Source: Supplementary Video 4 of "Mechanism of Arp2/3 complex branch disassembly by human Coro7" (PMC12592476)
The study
The authors use purified proteins, structural work and cultured cells to ask how human Coro7, a coronin-family protein, affects the Arp2/3 complex, which starts a new (branch) actin filament on the side of an existing (mother) filament. They compare full-length Coro7 with shortened versions.

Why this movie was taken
It tests the shortened construct β2CA, which lacks the first β-propeller domain (β1). There are no cells: fluorescent rabbit muscle actin filaments, anchored to a coverslip in a flow chamber, carry branches made with Arp2/3 complex and N-WASP WCA, and are imaged by TIRF microscopy. Branches align with the buffer flow. At 270 s the flow rises from 25 to 200 µL/min, raising the estimated force on a 2 µm branch from about 0.05 to 0.45 pN. One panel, shown in magenta and cyan; the text does not say which actin each colour marks. One frame every 25 s, printed clock 0 to 850 s. Scale bar 2 µm.

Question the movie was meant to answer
What happens to the branches and the mother filament over time with β2CA present, before and after the flow increase?

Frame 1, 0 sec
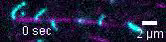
This is a minimal, cell-free branched actin network. Arp2/3 complex, activated by N-WASP WCA, binds the side of a mother filament, and its Arp2 and Arp3 subunits act as the first two subunits of a daughter. The daughter's pointed end stays held at the junction while its barbed end grows away, typically at about 70°. In other work, these junctions loosen as Arp2/3 ages through ATP hydrolysis and phosphate release, and pulling speeds detachment. Flow drag on each daughter supplies that pull here, so branch survival reports how well Arp2/3 holds on with β2CA present, first at about 0.05 pN and later at about 0.45 pN for a 2 µm branch.

The junctions now appear intact under weak load. A long mother filament carries at least three clear daughters, roughly 1 to 2 µm long, distinguishable because the short side filaments carry a different actin label. They leave from both sides and lean the same general way, probably downstream, without lying flat against the mother. A compact spot bearing both labels may be a very short branch. The curved filament at one end and the thick one near the other could be branches, or new actin added to the mother's ends; detachment behaviour may help decide.

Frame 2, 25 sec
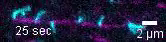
Every daughter seen at 0 s is still on its mother filament, so the Arp2/3 junctions held through these 25 s with β2CA present, which is too short a time to judge how stable they are. What changes is posture. The daughters swing and flex about bases that stay put along the mother: the curved filament at the mother's end bends over further, while the daughter on the opposite side stands more upright. Such mixed movements suggest thermal motion competing with weak drag, with the junction and the filament itself both flexing, rather than progressive opening of the junction.

The compact double-labelled spot now projects from the mother's side, strengthening the reading that it is a very short branch, earlier seen lying over its mother. The thick filament at the far end has spread into a fan, perhaps because it moved during imaging or because more than one filament is there. Neither end structure has yet revealed whether it is a branch or an end extension.

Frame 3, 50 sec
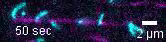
All the daughters are still attached at 50 s, so every Arp2/3 junction has now lasted 50 s of weak drag with β2CA present. The postural changes reverse: the curved filament at the mother's end, bent over at 25 s, has opened into a broad arc, while the daughter on the opposite side, which stood upright, leans over again. A junction gradually giving way should lean further and further, so this back-and-forth better fits thermal bending of intact branches around fixed bases, with flow only biasing their direction.

The compact double-labelled spot again lies over the mother, as expected if a very short branch is pivoting there, though its short length makes this tentative.

Beneath the curved filament, a bright spot that looked like its spur at 25 s stayed in place as the filament swung clear. It is probably a separate actin fragment or aggregate on the glass, not a branch. The mother shows no new break.

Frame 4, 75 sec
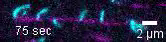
Every Arp2/3 junction seen so far has now held for 75 s of weak drag, with no daughter lost and no new break in the mother filament. The informative change is at the compact double-labelled spot, which has swung out as a clear daughter of roughly 1.5 µm, about as long as its neighbour. Its base has kept its place along the mother, so this is an attached branch, and calling it very short was probably wrong. At 50 s it was likely pointing away from the glass, where TIRF excites only the part nearest the surface. Rapid elongation could also lengthen it, but the neighbouring daughters did not grow comparably, so reorientation fits better.

That range of motion suggests the daughter pivots in three dimensions while Arp2/3 keeps its grip. The fan at the mother's far end now resolves partly into a brighter, upright portion and a fainter one, favouring more than one filament, though its attachment remains unclear.

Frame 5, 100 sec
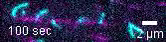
Arp2/3 still holds every clearly identified daughter at 100 s under weak drag. The middle daughter, about 1.5 µm long at 75 s, has shrunk back to a compact spot at nearly the same base. Filaments don't lose and regain that length so quickly by ordinary subunit exchange, so this supports the pivoting reading: the daughter has probably tipped out of the thin TIRF layer again.

The fan at the mother's far end now resolves into two filaments diverging from one apex, which settles that there is more than one. A shared origin fits a filament extending the mother's end with a branch close to it, or two closely spaced branches, but labels alone can't separate these.

The mother stretch leading to that apex, already faint at 75 s, is now barely visible. It may have lifted from the glass or broken. The apex has hardly moved, so it remains tethered somewhere, though perhaps by its own surface anchor; a break isn't established.

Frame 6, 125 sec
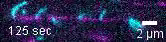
The mother filament itself has moved, and its daughters have moved with it, which is good evidence that Arp2/3 still holds them at 125 s under weak drag. The mother's far half swung sideways by roughly 0.5 µm and straightened, while the end with the curved filament hardly shifted, so the far half is probably only loosely anchored. The upright daughter and the compact middle one kept their places along the mother as it moved.

The apex of the two-filament fan shifted the same way, and a faint mother stretch again points toward it. This coordinated movement favours a continuous connection and weakens my earlier suggestions of a break or a separate surface anchor at the apex. The two filaments have merged into a broad patch, probably because they swung together or moved during exposure.

The opposite-side daughter looks shorter, which reorientation could explain; its base remains. The thin gap in the mother just upstream of it, under 1 µm long, is not a new cut: the mother has been dim at this same place since 0 s, so sparse labelling is the likelier reading.

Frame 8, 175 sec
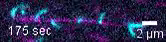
Arp2/3 continues to hold every identified daughter through 175 s of weak drag, and the clearest new evidence is at the mother filament's far end. The two filaments there have separated from a merged patch into a sharp fork: one roughly continues the mother's line, and the other leaves at about 50 to 65°, not far from the roughly 70° typical of an Arp2/3 junction. They were only about 35° apart at 100 s, so the arms flex and one frame's angle is weak evidence. The geometry would fit new actin added to the mother's end with a branch at or near its start. The other daughters lean toward this end, which would fit it being the fast-growing barbed end, though flow also biases their lean. By the same logic, the curved filament at the opposite end is more likely a branch than an extension.

The opposite-side daughter has recovered its length, supporting reorientation rather than loss of subunits. The dim stretch of mother beside it is fainter than its flanks but unchanged in place since 0 s, so it gives no sign of severing. The curved filament's outer part has dimmed while its base remains, probably because it lifted or moved.

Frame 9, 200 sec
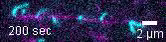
Arp2/3 still grips every identified daughter at 200 s under weak drag, and the mother filament has again supplied a test of that grip. Its upstream and middle stretches moved sideways by about 0.3 to 0.5 µm, and both the opposite-side daughter and the compact middle daughter moved with it. The probable glass-bound fragment beneath the curved filament did not move, so this is the mother swaying and not the field drifting. A filament merely lying nearby on the glass would not be expected to follow, so these two daughters are most likely held at their junctions. The mother moved somewhat less just beyond the upright daughter, which hints at uneven anchoring along its length.

The daughters keep flexing while their bases hold. The upright one has bent into a hook toward the mother's far end, and the opposite-side one has blurred, probably from movement during imaging. The curved filament's dimmed outer part is visible again, confirming reorientation rather than shortening. The fork's arms are less distinct but still meet at the same apex. No debranching is visible before the flow increase.

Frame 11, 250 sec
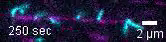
Arp2/3 holds every identified daughter through 250 s, so no branch is lost in the whole weak-drag period visible so far with β2CA. This is the baseline for the flow increase at 270 s.

The fork at the mother's far end shows how flexible an intact attachment can be. Its arms blurred together at 225 s, then reopened to about 60 to 75°, with both turned the same way from their 200 s positions. Arms that spread apart again toward the typical Arp2/3 angle support at least one branch at or near the apex, although the angle has ranged from about 35° upward and cannot alone identify the junction. Mother signal now nearly reaches the apex, further weakening the idea of a break there. A general shift of the field accounts for part of the apex's movement.

The roughly 2 µm daughter between the curved filament and the opposite-side one swung down close along the mother at 225 s, and now keeps a bright base with a dim outer part, so it too is probably tipping partly out of the TIRF layer. The compact middle daughter regains a faint, diffuse outer portion, as expected if it is pivoting in the same way. The short dim stretch of mother between the two upstream daughters remains where it was at 0 s, with bright actin on either side, so it does not look like progressive severing.

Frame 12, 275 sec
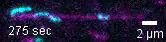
The ninefold rise in drag at 270 s straightens the network and is followed by the first apparent losses. The mother filament is pulled taut, and the surviving daughters swing downstream and lie nearly along it: the curved filament, now straightened to about 2.9 µm, the roughly 2 µm daughter next to it, the opposite-side daughter and the formerly upright one. Their bases hold, so these Arp2/3 junctions survive the initial pull.

The middle daughter's spot is gone while the mother runs unbroken beneath its site. Stronger flow should lay an attached branch flatter, so debranching is more likely than tipping out of TIRF.

Both arms of the fork have also vanished, yet faint mother actin now reaches about 2 µm past the old apex. The mother's visible path to the apex was already nearly straight, and the bases upstream have barely moved, so 2 µm of slack was not lying there in the plane of the glass. More likely the mother's end had been held out of the TIRF layer and flow has laid it down. My reading of one arm as an end extension is therefore weaker, and two detached branches near the apex fit better, though breakage near the tip can't be excluded. The 25 s gap hides the order, and detachment within it cannot be timed against the flow step.

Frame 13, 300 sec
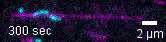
Debranching continues under the stronger drag. Two more daughters, the curved filament at the mother's end and the formerly upright one, are lost between 275 and 300 s. The mother filament remains continuous beneath the upright daughter's site and keeps its length toward the far end, so Arp2/3 junctions most likely failed rather than the mother. Neither the middle daughter nor the fork arms have returned, which strengthens the case that they were lost too.

Faint mother actin now appears at and slightly beyond the curved filament's old base, supporting its identity as a side branch. The compact spot left nearby lies off the mother and away from that base, where the glass-bound fragment has been since 0 s once field drift is allowed for, so it is very probably that fragment and not a remnant of the daughter.

Two adjacent daughters still hold, roughly 1.5 and 2 µm long. The lost curved filament was the longest, at nearly 3 µm, but the lost upright daughter was no longer than these survivors, so drag set by length cannot alone explain which junctions fail. Chance may be enough: in other work, aged mammalian branches under constant pull are lost along a single exponential, so even like junctions fail at widely scattered times (PMC13348673). Without a control, β2CA's contribution cannot be judged.

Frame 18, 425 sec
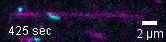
Arp2/3 loses another daughter, the roughly 2 µm one next to the curved filament's old site. It kept its base and nearly its full length through 400 s, then was gone at 425 s. Loss in one step, without prior shortening, fits failure at the junction better than depolymerisation, and bleaching is unlikely because the neighbouring daughter stays bright. No remnant marks the base, though breakage very close to it can't be excluded.

Mother signal is faint where this daughter's outer part had lain, but the mother has been dim there since 0 s and the filament beyond keeps its line and reach, so the faintness is no evidence of severing.

This junction held for at least 130 s after the flow step, whereas most losses came by 300 s. With so few branches, that spread could be chance, or junctions may differ in strength, for example in Arp2/3's nucleotide state or bound β2CA. Only the opposite-side daughter, about 1.5 µm long, remains clearly attached. The compact off-mother spot persists without trailing downstream, further supporting a glass-bound fragment.

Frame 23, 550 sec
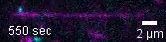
Arp2/3 loses its last clearly identified daughter here, leaving the mother filament without any clear branch. The opposite-side daughter, about 1.5 µm long, kept its base and length through 525 s and was gone by 550 s. As with its neighbour, loss in one step after steady attachment fits sudden junction failure better than gradual depolymerisation, although breakage just beyond the base remains possible.

This junction held for at least 255 s after the flow increase, under roughly 0.34 pN if drag scales with length. With no visible weakening beforehand, its failure was probably a chance bond rupture made more likely by sustained pull.

The mother still reaches as far downstream, and actin now runs continuously beneath this daughter's site, with faint signal across the previously vacated one. Debranching without severing is therefore the better reading for this mother with β2CA. The compact off-mother spot remains, as expected for a glass-bound fragment. Without a control, the construct's effect on junction lifetime stays open.

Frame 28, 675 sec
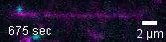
With no daughters left, the mother filament simply endures the stronger flow. From 550 to 675 s it stays taut and reaches as far downstream, and no new branch appears. The Arp2/3 junctions have therefore failed while the mother actin has lasted at least 400 s after the flow step, so debranching with β2CA present did not require visible loss of the mother.

A dim stretch, under 1 µm long, shows toward the mother's upstream end. Once field drift is allowed for, it sits where the mother was already dim at 0 s, before any branch was lost, and it is easier to see now that no daughter lies across it. The actin beyond it keeps its line, whereas a severed piece would be swept away unless anchored downstream. Sparse labelling is therefore the likeliest cause, though a break held by anchors since before the movie can't be excluded.

A separate short filament beside the mother arches by 600–625 s and then returns, probably a partly tethered filament flexing. The compact off-mother spot persists.

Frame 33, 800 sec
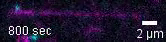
The mother filament outlasts its branches for another 125 s of strong drag, still taut and reaching about as far downstream at 800 s, with no new or reattached daughter. That extends its survival to at least 525 s after the flow step, so the contrast between failed Arp2/3 junctions and persisting mother actin holds with β2CA present.

The narrow dim stretch near the upstream end keeps the place along the mother that it has had since 0 s, without clear widening. Depolymerisation from severed ends should enlarge a gap, so its constancy favours a sparsely labelled stretch, though a break between anchored, stable ends would look similar. A second faint stretch near the downstream tip stands out at 800 s, but it has lain at nearly the same place since the mother's end came into view at 275 s. The actin beyond it has resisted the flow throughout, which argues against fresh severing there too.

The separate short filament swings from slanting to nearly along the flow, as expected if it is only partly tethered. The compact off-mother spot persists.

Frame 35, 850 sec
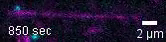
The mother filament ends the movie without any identified daughter but still taut and reaching about as far downstream, having outlasted its Arp2/3 junctions to 580 s after the flow step. At 850 s its downstream half lies 0.2 to 0.3 µm to one side of its 825 s position while its upstream end stays put. It has made similar swings back and forth since the flow step, so this is continuing sway of a loosely anchored downstream half and not a lasting displacement. A severed piece there would probably have been swept away, so the narrow dim stretch upstream, in place since 0 s, is more likely sparsely labelled actin than a break. The fainter stretch near the tip remains, unchanged in place, with the terminal actin still beyond it, so severing there is unsupported as well.

The separate short filament slants at 825 s and looks compact at 850 s, probably still pivoting on a partial tether.

Overall, with β2CA present, no branch loss was seen in the frames before the flow rise, then all identified daughters went by 550 s, without clear mother severing. Whether β2CA hastened or delayed debranching needs a control.

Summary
Arp2/3 complex anchors each daughter actin filament to the side of a mother, and flow drag on the daughters tests that anchor. Under weak drag (0–250 s), with β2CA present, no identified daughter was lost. Daughters swung and changed apparent length while their bases held, and some followed the mother when it shifted (125, 200 s), so their junctions were probably flexible but intact. After flow rose at 270 s, the network was pulled straight. By 275 s the middle daughter and both fork arms at the far end were gone; by 300 s the curved and upright daughters had followed. A daughter about 2 µm long was lost between 400 and 425 s, and the last, about 1.5 µm, between 525 and 550 s. The mother stayed taut to 850 s, its downstream half swaying. Its upstream dim stretch sits where it was at 0 s, before any branch loss, which favours sparse labelling over severing.

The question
The movie answers this clearly for the branches and partly for the mother. Before the flow increase, identified branches persist (0, 100, 250 s). The first losses appear at 275 s, though the 250–275 s gap straddles the flow step; only one clear branch remains at 425 s and none from 550 s. Abrupt losses without visible shortening, best seen for the last two, favour debranching over depolymerisation. The mother outlasts its branches (425, 850 s) without clear severing, although anchored breaks at its two steady dim stretches remain possible. This movie alone cannot show whether β2CA hastens debranching, but the study's companion movies help. After the same flow step, several branches without Coro7 stay attached for more than 1,000 s, though others leave early; three remain to the end with β1β2, and one of two with CA lasts to about 850 s after the step. Full-length Coro7 clears its branches within 63 s. β2CA, clearing all by 280 s, looks faster than no Coro7 and slower than full length, but with few branches per movie this is only a hint.

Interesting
1. Junctions that failed under strong flow lasted from under 30 s to at least 255 s after the step, and length did not predict the order. Chance may suffice: in other work, aged mammalian branches under constant pull are lost along a single exponential (PMC13348673). Bound β2CA could differ between junctions, and so could nucleotide state, though reported phosphate-release times range from seconds to minutes. The spread is clear, its cause is not. Pool many branches, vary age and nucleotide state, and image labelled β2CA.

2. The middle daughter alternated between a compact spot and about 1.6 µm (50–100 s). It may pivot out of the TIRF layer on a compliant junction; I am moderately sure. Faster imaging with depth information, with and without β2CA, would test this and whether compliance predicts detachment.

3. Both fork arms vanished together, while faint mother actin appeared about 2 µm beyond their old apex. The mother's path to the apex was already nearly straight, so its end was probably hidden above the TIRF layer and not slack in the plane. That makes two branches near the apex likelier than an end extension, with low to moderate confidence. In other work, force-driven debranching usually leaves Arp2/3 on the mother (PMC10816697). Labelling Arp2/3 and imaging the flow step at one-second intervals would show how many junctions sat there and whether β2CA removes Arp2/3 along with the branch.

